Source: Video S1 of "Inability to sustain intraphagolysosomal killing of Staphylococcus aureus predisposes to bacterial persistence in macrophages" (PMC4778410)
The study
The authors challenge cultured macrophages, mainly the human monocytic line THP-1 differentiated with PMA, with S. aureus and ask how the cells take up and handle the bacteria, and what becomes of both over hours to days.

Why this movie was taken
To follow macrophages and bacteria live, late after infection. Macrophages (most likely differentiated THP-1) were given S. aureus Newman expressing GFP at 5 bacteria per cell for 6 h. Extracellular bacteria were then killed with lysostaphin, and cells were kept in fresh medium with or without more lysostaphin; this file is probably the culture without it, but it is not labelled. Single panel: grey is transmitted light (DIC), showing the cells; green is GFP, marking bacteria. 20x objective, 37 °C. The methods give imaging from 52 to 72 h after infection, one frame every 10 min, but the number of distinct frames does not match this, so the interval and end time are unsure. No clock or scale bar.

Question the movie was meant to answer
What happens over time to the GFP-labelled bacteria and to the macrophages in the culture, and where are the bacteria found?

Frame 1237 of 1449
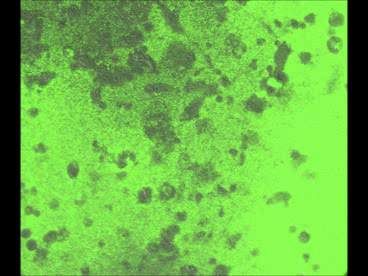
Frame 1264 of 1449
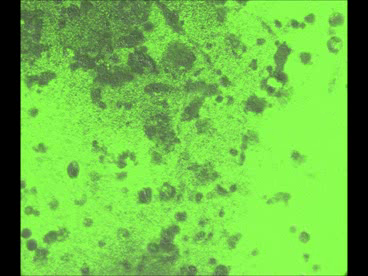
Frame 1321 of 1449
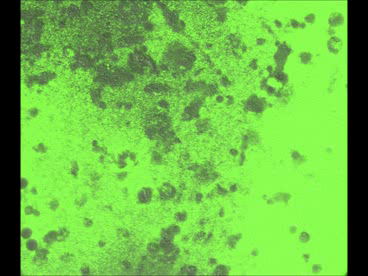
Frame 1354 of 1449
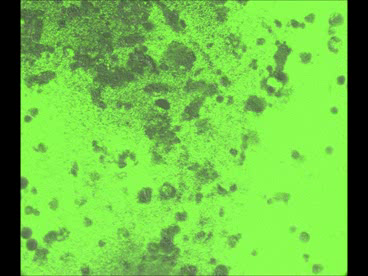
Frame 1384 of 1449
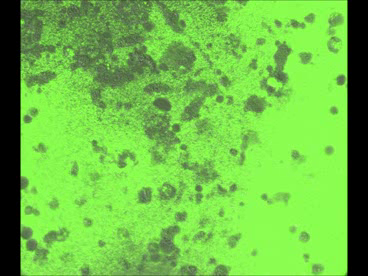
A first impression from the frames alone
A late wave of ballooning occurs at scattered sites despite different times of bacterial contact. Seen: smooth GFP-poor bodies appear or enlarge at the older colony's outer margin by about 1237, between central hosts by 1354 to 1384, and at the younger colony's edge and elongated remnant by 1354 to 1414. These areas were overrun hundreds of frames apart, and the bodies keep their size when GFP recovers. Inference: a culture-wide late cue, such as acid, energy loss or density-dependent phenol-soluble modulins, may matter more than time since contact. Blebs, gas or fluid pockets, and detached cells settling are alternatives.

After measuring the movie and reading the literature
Late smooth bodies swell inside a bacterial lawn
Hours after bacteria overran a macrophage culture, smooth bodies free of bacteria appeared and mostly grew, 12 of the 19 followed starting in about the last three hours, but what they are and what sets their timing cannot be told from this one movie.

No dye, pH reading or second movie exists, so what these bodies are and why they arise late are untested. Two of my own checks also went against the first account: bodies do not lie nearer old host outlines than chance, and a loose dependence on contact time is not excluded.

By about 67 h the field is nearly a lawn of GFP bacteria with macrophages as dark outlines. The paper shows images to 63 h and then only total fluorescence, which levels off.

Seen: of 20 sites followed, 19 gave a smooth GFP-poor body, and at 15 of these a core as green as its surroundings fell to 0.25-0.46 of local green. Dark area grew at least 1.5-fold in 14 of 19 and not in 5. One of the 14 then vanished and its space turned green. Registration is stable, though one of three control outlines in the saturated zone followed brightness.

Seen, with caution: 12 of 19 onsets come after frame 1275, about 73 h (p = 0.004), and 9 of 14 in an automatic count. The cut was chosen afterwards, and 6 of the 12 fall in brightness dips; without those frames 6 of 13 are late (p = 0.04). It is a rise in rate and not a synchronous wave, since others begin at about 920, 1114 and 1174.

Undecided: the first reader proposed that a culture-wide cue matters more than time since contact. The slope of onset on contact is 0.31, 0.47 or 0.72, depending on how contact is measured and which bodies are used. Simulations that include the movie's end disfavour a tight delay, allow a broad one, and disfavour a pure clock. Bodies at the older margin also start earlier (p = 0.045), although contact rank among overrun pixels is flat. I cannot tell which applies.

Inferred: swelling or blebbing of dying macrophages is the likeliest identity at about even odds, because the bodies are smooth, expand and push bacteria aside. Gas pockets are the main rival. Large bubbles on infected macrophages are known (PMC11433784), and macrophage lysis with S. aureus outgrowth is known (PMC2169301). The medium lacked bicarbonate and acid strengthens alpha-toxin, which suggests a cue without testing it.

The source text, Figures 2 and 5 and S11-S12 do not show these bodies. What is left as new is narrow: a late rise in GFP-poor bodies, in 19 followed in one field. A membrane and viability dye with a buffered parallel well, imaged past 76 h, would decide it.

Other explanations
1. Contact age with a broad delay. For: slopes 0.31-0.72, simulation, and earlier onset at the older margin (p = 0.045). Against: flat contact rank. About 0.4 for the timing.
2. Gas bubbles or fluid pockets. For: smooth, growing, no more often beside old outlines than chance (10 of 17 against 50%), some on bare substrate. Against: some are oval or irregular, such as (163,103). DIC rims could not be read because of compression. About 0.25.
3. Cells or debris settling into focus. For: (329,150) darkens within about one image; 5 of 19 fail the growth criterion. Against: 14 of 19 enlarge in place. About 0.15 overall.
4. Brightness, focus or saturation artefact. For: 6 of 12 late onsets fall in dips, and apparent area follows brightness on the right. Against: persistence after recovery, ratio near 1 in earlier dips for three of the six, 6 of 13 still late without dips (p = 0.04), fixed registration. As the cause of the bodies 0.05; it may inflate the late clustering.
5. Local bacterial lysis leaving clear patches. Against: sharp expanding outline. About 0.05.

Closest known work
Nearest opened: PMC11433784 (passages), live imaging of Streptococcus suis on porcine alveolar macrophages with swelling and large plasma-membrane bubbles. Same morphology if the present bodies are host blebs; differs in pathogen, dyes and no lawn. Left as new: only the late rise in GFP-poor bodies within an S. aureus lawn.
PMC4778410 (source, opened): GFP-filled cells lyse; late GFP-poor bodies not described in the parts read.
PMC2169301 (passages): S. aureus Newman persists in human macrophages, then grows in the medium before or with lysis; no ballooning or contact timing in those passages.
PMC7773986 (passages): S. aureus or its supernatant gives calcium overload then blebs in HeLa cells.
PMC13561424 (passages): acid or alkaline pH raises alpha-toxin killing, including THP-1; makes an acid cue plausible, does not show it.
PMC4466499 (opened for swelling and bleb terms, nothing useful; abstract): extracellular LukAB causes necrosis. PMC4399879 (abstract only): toxin-driven necroptosis.

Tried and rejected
Budding beside host outlines: tested and not above chance; withdrawn as evidence. Contact-independent timing: the first slope (0.31) looked like support, but other contact estimates gave 0.47 and 0.72, and simulation allows a broad delay; narrowed. Brightness dips: rejected as the cause of the bodies but not as a contributor to clustering. Drift: rejected. Difference maps alone: too noisy in the top lawn. DIC rims to tell gas from cell: unreadable. One control outline, (304,237), was unstable with brightness, and one candidate, (294,229), failed.

